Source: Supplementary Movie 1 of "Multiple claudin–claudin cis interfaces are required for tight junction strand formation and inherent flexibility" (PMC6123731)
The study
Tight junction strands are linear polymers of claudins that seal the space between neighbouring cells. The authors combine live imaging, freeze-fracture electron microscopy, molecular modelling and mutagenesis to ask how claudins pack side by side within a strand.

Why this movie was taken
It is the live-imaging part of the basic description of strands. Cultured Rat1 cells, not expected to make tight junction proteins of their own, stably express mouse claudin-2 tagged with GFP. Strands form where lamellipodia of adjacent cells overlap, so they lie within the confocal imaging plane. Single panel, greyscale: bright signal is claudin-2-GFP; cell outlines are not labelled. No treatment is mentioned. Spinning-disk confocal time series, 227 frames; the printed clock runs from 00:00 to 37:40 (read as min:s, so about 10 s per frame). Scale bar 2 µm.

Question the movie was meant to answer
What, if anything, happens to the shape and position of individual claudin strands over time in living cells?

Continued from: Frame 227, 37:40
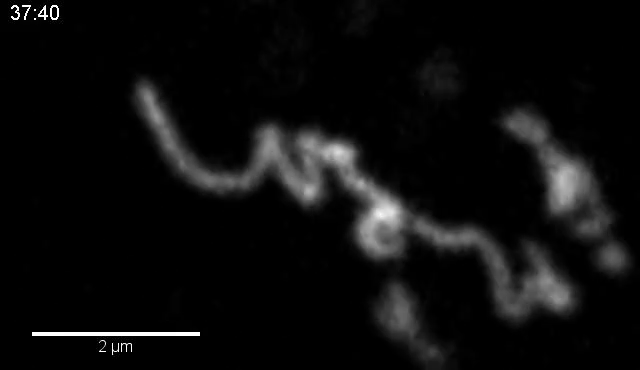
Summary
Claudin-2 polymerises into strands within apposed membranes. From other work, claudins bind side by side in each membrane and across to the neighbouring cell. Because Rat1 cells should lack their own tight junction proteins, this motion probably reflects claudin-2 polymers moved by membrane flow, actin or thermal bending; none of these is visible here. In other live imaging of Rat-1 cells, claudin-2 strands also broke and annealed, whether or not they could bind ZO-1 (PMC7946388).

The strands persist while bending and drifting. The long strand's hook (00:00) becomes a V (11:40), a pinched ring (about 15:40–22:40) and then waves (27:40–37:40). Its contour is about 4.2–4.5 µm where it can be traced well, so folding explains most apparent shortening. Late on, crowded bends leave only about 3.7–4.1 µm traceable, so some loss then cannot be excluded.

Connections also change. The arch separates from the stub by 02:20, joins the long strand around 05:00–05:30, and attaches to the closed loop around 17:00. The stub is recaptured beside that attachment at 20:00 and separates again by about 34:40. Other contacts recur without lasting: arch and stub at 13:00 and again at 14:50–15:20, lone strand and loop at 31:00–32:10 and 33:00–34:40. A claudin-bearing spot, probably a vesicle, passes the long strand around 24:40–25:30 without visibly joining it. After its last separation the stub fades to about a third of its early signal while the loop keeps its own.

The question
Individual strands neither stay rigid nor stay put. They bend, straighten, buckle and shift by tenths of a micron within minutes, while remaining recognisable polymers. The movie answers this clearly: compare the long strand at 00:00, 11:40, 20:00 and 27:40, and the lone strand, which straightens, pivots and crumples independently. Such local differences rule out simple cell or stage drift.

Breaking and joining are only partly answered. Gaps at 02:20 and 35:00–37:40 support separation, while lasting contacts after 06:30 and 17:00 support joining. Light microscopy cannot distinguish bonding from close apposition, and one field cannot give rates or identify the driving force.

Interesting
1. Touching does not ensure joining. The arch–loop contact lasts, but the arch met the stub at least twice and slid off. Claudin bonding may need a particular angle or site. Confidence is moderate. Score many encounters by angle with super-resolution imaging, and compare mutants of the side-by-side interface.

2. The clearest separations occur where pieces meet, while the submicron loop stays closed throughout, even as the stub detaches. Junctions may be weaker than continuous strand. Confidence is low to moderate, with few events. Correlate live imaging with freeze-fracture, and measure break sites in many strands.

3. Slack moves along strands with little sign of net subunit gain. The stub's signal stays within about 5% between 02:30 and 09:00 as it compacts and opens, and the stub–loop mass brightens locally without clear added total. Its late fade could be claudin loss or focus. Confidence is moderate for folding and low for any force: simulated claudin-15 strands have a persistence length of only about 140 nm (PMC10970134), so thermal bending could contribute, and the lone strand's long straight spells may instead report tension. Photobleach or photoconvert part of a strand to test exchange, image in depth, label actin and membrane, inhibit actin or myosin, and compare claudin-2 that can and cannot bind ZO-1, since a tag on its C-terminal end could itself block that binding.

